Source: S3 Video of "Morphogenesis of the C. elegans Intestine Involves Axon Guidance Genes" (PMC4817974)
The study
The authors use confocal imaging of live, uncompressed C. elegans embryos, 3D reconstruction from traced cell outlines, mutants and laser ablation to follow how the descendants of one cell, the E blastomere, build the 20-cell intestine.

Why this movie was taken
It is part of the description of normal development. It shows one optical plane through the right side of the intestinal primordium, starting at the E8 stage (eight E descendants); anterior is left, dorsal is up. The greyscale signal outlines cell membranes; it is probably the intestine-specific membrane reporter (end-1::GFP::CAAX) of the wild-type imaging strain, but the caption states neither strain nor channel. Numbers in labels give the intestinal ring a cell will contribute to, R or L its side; a slash (e.g. 2/5R) marks a cell whose descendants join two rings. 'Cell death' marks a dying cell, MSpaapp. The clock gives developmental time in minutes, 193 to 313, with frames about 8 min apart. No scale bar.

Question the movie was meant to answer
How do the shapes, positions and neighbours of the right-side intestinal cells change over this period?

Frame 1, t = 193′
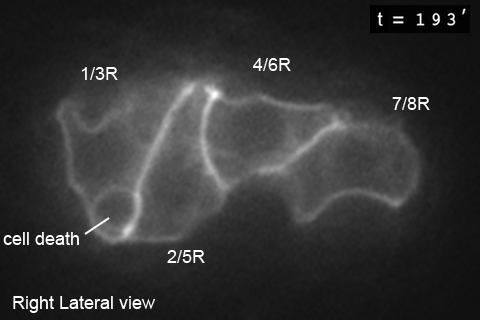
The intestine of *C. elegans* descends clonally from the E blastomere: its internalised descendants divide, polarise around a midline and rearrange into paired rings that surround a lumen. This movie follows the right side from E8. Because 1/3R and 2/5R will contribute to interleaved rings, their descendants must end up with different neighbours from those birth order alone would give. The question is how division, cell shape and changing contacts achieve that.

At 193′ the four right-side cells already form a cohesive anterior-posterior row, but not a simple one. 2/5R is a wedge between 1/3R and 4/6R, narrow dorsally and broad ventrally, while 4/6R lies dorsally and meets 7/8R along an oblique contact. Shared borders look strongest, as expected where two labelled membranes abut. The concave ventral face of 7/8R is probably moulded around an unlabelled neighbour, perhaps a primordial germ cell.

The dying MSpaapp appears as a small round profile in the ventral part of 1/3R, against 2/5R. If the reporter is intestine-specific, that outline is intestinal membrane wrapped around an MS-lineage cell, suggesting engulfment by 1/3R; one plane cannot distinguish complete internalisation from a deep pocket. No cell is visibly dividing yet.

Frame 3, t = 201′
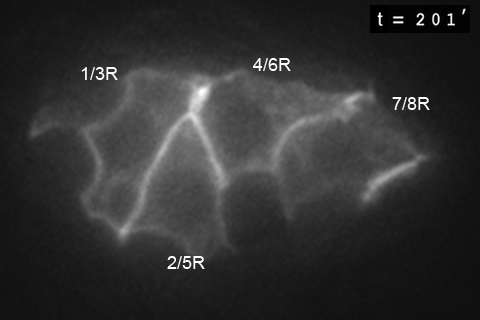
The right-side cells have begun exchanging neighbours before dividing. 1/3R and 4/6R now share a short, strong dorsal contact, whereas 2/5R, which separated them at 193′, has lost its dorsal reach and tapers to a point beneath it. This matters for ring order: if their daughters are to line up 1-2-3-4-5-6, 3 and 4 must be neighbours, so this contact probably prefigures that pairing and leaves 2/5R placed to insert daughters on either side. Contraction of the old 2/5R tip, or adhesion pulling 1/3R and 4/6R together, could drive the exchange; a shift in optical plane could exaggerate it.

1/3R sends a thin process anteriorly and its front face becomes scalloped. 2/5R and 7/8R extend ventral edges around an unlabelled space below 4/6R, probably moulding to a neighbouring cell. MSpaapp's outline remains within 1/3R but is fainter, consistent with corpse degradation or movement out of focus.

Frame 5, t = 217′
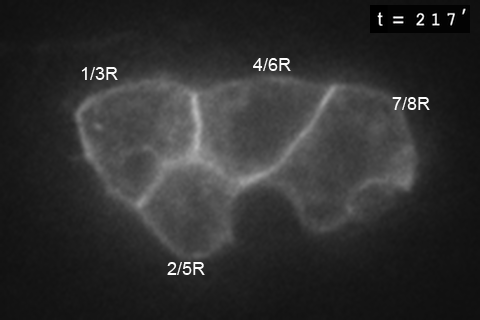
The neighbour exchange has become established: 1/3R and 4/6R lengthen their dorsal contact from a short tip into a full lateral border, mostly in the first half of this interval, while 2/5R shortens into a ventral cell beneath them. Its persistence makes an optical-plane shift less likely as the whole explanation. 4/6R also loses nearly all of its free ventral face as 2/5R and 7/8R converge beneath it, which would help place 5 between 4 and 6 later.

By 217′ 1/3R has lost its anterior process and bulges outward, and 2/5R is rounder. Rising cortical tension, possibly ahead of mitosis, could explain this, but no furrow is visible. 7/8R's posterior-ventral membrane folds, then bounds a small pocket. The pocket's interior carries about as much reporter as 7/8R's own cytoplasm, unlike the dark space under 4/6R, so it is probably part of another intestinal cell, such as 7/8L, or a fold of 7/8R, rather than an unlabelled neighbour.

A clear rimmed profile, probably MSpaapp, lies inside 1/3R beside 2/5R, so its earlier fading probably reflected focus rather than degradation; engulfment is better supported.

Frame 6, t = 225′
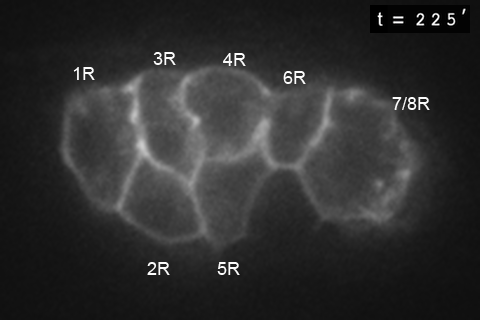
Three of the four right-side cells have divided, or nearly so, along the anterior-posterior axis within about 8 minutes, turning the earlier neighbour exchange into early ring order. 1/3R has given 1R and 3R, 2/5R has given 2R and 5R, and 4/6R has given 4R and 6R. 3R and 4R inherit the 1/3R-4/6R contact, as predicted. 2R sits beneath 1R and 3R. 5R lies mainly beneath 4R, but its upper corners also share short borders with 3R in front and 6R behind. The 3R-5R contact does not fit final ring order, so 4R still has to come between them, and 2 and 5 still have to move dorsally to intercalate.

4R is rounded and the 4R-6R border is bright at both ends but indistinct between them, suggesting cytokinesis is just finishing, though a tilted membrane could look the same.

7/8R is undivided. It has lost its ventral lobe and pocket and rounded up, perhaps entering mitosis later. 6R keeps a small free ventral face, so the earlier closing beneath 4/6R has partly reversed. MSpaapp is no longer distinct, so its fate is unclear here.

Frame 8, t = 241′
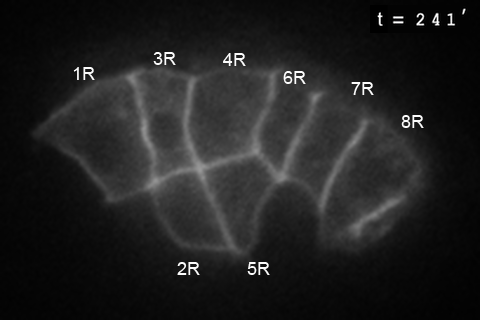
The right-side row completes this round of division and begins to intercalate, but only around 5R. 7/8R divides into 7R and 8R by 233′, one step behind its neighbours; the new border is brightest dorsally at first, probably where the last ingressing membrane gathered, and is smooth by 241′. The 4R-6R border is now sharp too, and 4R has flattened against its neighbours, consistent with completed cytokinesis and renewed adhesion.

The 3R-5R contact seen at 225′ shrinks by 233′ to a point where 2R, 3R, 4R and 5R meet. Between 233′ and 241′, 5R nearly doubles its short border with 6R, reaching 7R's edge and covering 6R's free ventral face, a first step toward inserting between 4R and 6R. 2R does not match this: its border with 1R shrinks to about a point, leaving it under 3R, while 1R stretches into an anterior tip. Rings 1-2-3 are thus not yet forming in this plane.

5R, 7R and 8R now cup the unlabelled neighbour. A strong oblique membrane appears ventrally by 8R, perhaps contact with another intestinal cell, or a fold.

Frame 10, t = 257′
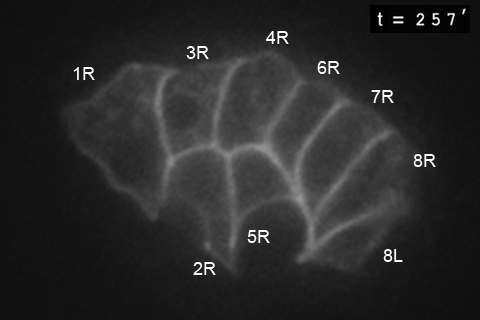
Intercalation now starts at the anterior end. Between 249′ and 257′, 2R converts its near-point touch on 1R into a real lateral border, and 1R blunts its anterior tip and extends ventrally alongside it. This gives 2R its first clear foothold between 1R and 3R, though most of its dorsal face still lies beneath 3R. Meanwhile the crowded 2R-3R-4R-5R meeting point, still compact and bright at 249′, resolves into a short 2R-4R contact. That pairing does not fit final ring order, so it is probably transient or reflects tilted membranes.

Posteriorly, 5R lengthened its border with 6R mainly by 249′ and then largely kept it. 6R, 7R and 8R now taper ventrally into a fan while the whole primordium shortens by about 8% along its length, so ventral bending probably crowds their ventral ends. Apical narrowing is a weaker explanation: intestinal apical surfaces form along the central midline between cells (PMC9845746), no polarity marker is shown, and in the study's reconstruction the matching left cells taper even on their outer surface. The oblique ventral membrane is the 8R-8L contact, favouring a neighbouring intestinal cell over a fold. 2R's ventral face becomes concave, probably moulding around another unlabelled cell.

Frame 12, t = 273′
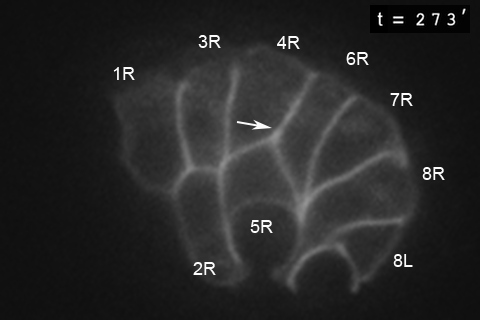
5R now drives upward between 4R and 6R. Its dorsal edge, a rounded dome at 257′, sharpens into an angular apex (arrowed), and its border with 6R lengthens and straightens. The 4R-6R border does not clearly shorten, so 5R is wedging in but has not yet separated the pair. Straight borders meeting at a sharp vertex suggest junctional tension, but ventral descent of 4R and 6R around 5R would look similar. The primordium as a whole also shortens by roughly a tenth along its length, so this insertion happens while the tissue compacts or bends.

Anteriorly, the 2R-4R contact collapses to a four-way point at 265′, then resolves as a tiny 3R-5R contact, restoring the pairing seen just after division at 225′. The 2R-4R pairing was therefore transient, and neither pairing fits ring order; the four cells appear to share an unstable meeting point, though a small shift in depth could also swap which pair touches. 3R narrows ventrally and 2R elongates beneath it, but 1R retracts its ventral extension and the 1R-2R border shortens, so that foothold has partly reversed.

7R's ventral end is now nearly a point. 8R and 8L mould a rounded cup around a second unlabelled neighbour; the two cupped cells may be the two primordial germ cells.

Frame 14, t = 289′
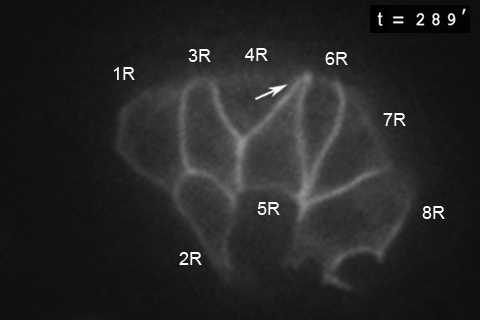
5R nearly completes its intercalation between 4R and 6R. The 4R-6R border shortens modestly by 281′, with a thickened stretch just ahead of 5R's tip, then collapses almost to a bright point at the dorsal surface by 289′ (arrowed). That stretch is probably a thin leading process of 5R flanked by two unresolved membranes, although shrinkage of the 4R-6R junction could also draw 5R up. 4R's ventral end rises and 6R's ventral tip stays put as 5R's apex climbs, which weakens the earlier alternative that those cells descend around it.

5R's advance pinches 4R into a ventrally pointed wedge and 6R into a teardrop. The 3R-5R contact lengthens, mostly by 281′, so 4R must extend ventrally later, or separate them at another depth. 3R also pushes down between sisters 2R and 5R, nearly ending their contact. 2R still lies beneath 3R, well behind 5R.

8L disappears by 289′, leaving 8R on the second cup, through cell movement or a change of plane.

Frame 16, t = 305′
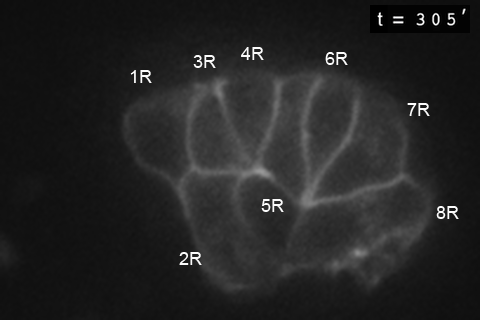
5R completes its intercalation: it separates 4R from 6R and takes its own place on the dorsal surface. Its tip first pushes 4R and 6R apart, leaving a narrow gap by 297′, then broadens so that the near-point at 289′ becomes a free dorsal edge by 305′. Spreading along the basal surface probably stabilises the insertion, though junctional relaxation could contribute.

4R extends ventrally at the same time and eliminates the 3R-5R contact, mostly by 297′, confirming that this pairing was transient. The order 3-4-5-6 is now continuous, with 4R and 5R as opposing wedges becoming more columnar.

2R lags: it retains only a short contact with 1R and lies beneath 3R along a flat border. It enlarges ventrally and, with 8R, nearly encloses the unlabelled neighbour under 5R, suggesting wrapping, although another intestinal cell entering the plane could look similar. 8R's smooth second cup is replaced by folded membranes, perhaps remodelling around the other neighbour or 8L returning to the plane.

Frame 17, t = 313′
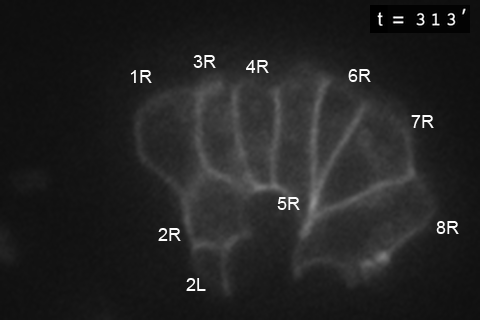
The posterior-middle part of the row settles from intercalation into columnar packing. 4R changes from a ventrally pointed wedge into a near-rectangular column, narrowing dorsally while its ventral end widens, and its borders with 3R and 5R straighten. 5R keeps its dorsal surface. A strengthened membrane along 8R suggests 5R also extends ventrally, though better alignment with the plane could contribute. Adhesion and balanced junctional tension probably equalise the columns; 6R and 7R stay wedge-shaped.

2R begins to follow anteriorly. Its flat dorsal face becomes an angled tip, its 1R border lengthens modestly, and 3R's underside slopes away. This resembles 5R's early wedging, but 2R remains far below the dorsal surface, so ring 2 is unfinished here.

2L now lies beneath a shortened 2R, so the ventral enlargement at 305′ may have included 2L. The cupped neighbour is again open ventrally, weakening the case for enclosure, while 8R's second cup returns.

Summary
The right half of the intestinal primordium builds ring order by combining neighbour exchange, division and intercalation. Four cells form a cohesive row at 193′, with 2/5R wedged between 1/3R and 4/6R. By 201′ those flanking cells touch dorsally, and by 217′ they share a full border above 2/5R. 1/3R, 2/5R and 4/6R divide along the anterior-posterior axis by 225′, although 4R-6R cytokinesis may still be finishing. 7/8R follows by 233′, giving eight right-side cells. The daughters 3R and 4R inherit the new contact, while 2R and 5R remain ventral.

5R then roughly triples its border with 6R (233′-249′), sharpens a dorsal apex (273′), reduces 4R-6R to nearly a point (289′) and gains a free dorsal surface by 305′. Meanwhile 2R, 3R, 4R and 5R swap contacts: 3R touches 5R at 225′, all four meet at a point, 2R touches 4R at 257′, and 3R-5R returns by 273′ until 4R separates them by 305′. The primordium shortens by about a fifth along its length, mostly between 241′ and 273′, as it curves ventrally. By 313′ 4R is columnar, while 2R has only begun wedging between 1R and 3R in this plane. Adhesion and cortical tension probably drive these changes, but neither was measured.

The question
The movie answers the question partly: clearly for 3R to 6R, incompletely for ring 2. The right-side cells change from broad, irregular blocks (193′) to narrower columns and wedges (313′). Neighbours change before division (193′-217′), when 1/3R and 4/6R meet above 2/5R, and again as 5R separates 4R from 6R (257′, 289′, 305′). The order 3-4-5-6 is continuous by 305′, and 7R and 8R keep their posterior order. 2R still lies beneath 3R at 313′, so 1-2-3 is unfinished. One plane without force or polarity markers cannot show full contacts in depth or identify what moves the cells. Depth matters: in the study's 3D reconstruction 5R reaches the dorsal surface first at the side of the primordium, by about 273′, and approaches the midline only by 313′.

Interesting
1. The mothers prefigure ring order. The 1/3R-4/6R contact precedes division and passes to 3R and 4R; the reconstruction also shows 2/5R losing its dorsal surface, so this is not just a focus shift. I am confident of the sequence here, but not that it is required. Trace the contact in 3D, then block it by local laser cutting or acute myosin inhibition and score daughter order.

2. 5R intercalates well before 2R. A thick stretch ahead of 5R at 281′ could be a leading process; a similar bright line precedes 2R in the companion movie, whose caption calls it a lateral protrusion. There it is arrowed from 289′, and 2R reaches the dorsal surface well after 313′. Contraction of the 4R-6R junction remains possible. The delay is clear, the mechanism uncertain. Label 5R alone to look for a process, image myosin and cadherin, and ablate the 4R-6R junction to measure recoil.

3. Intestinal cells persistently cup unlabelled neighbours, including the one beneath 5R. These could be primordial germ cells, which later form lobes that adjacent endodermal cells cannibalize (PMC9536838). I am confident of the main cup, only moderately of that identity. Add a germ-cell membrane marker, then remove those cells and ask whether 5R and 8R change shape or timing.

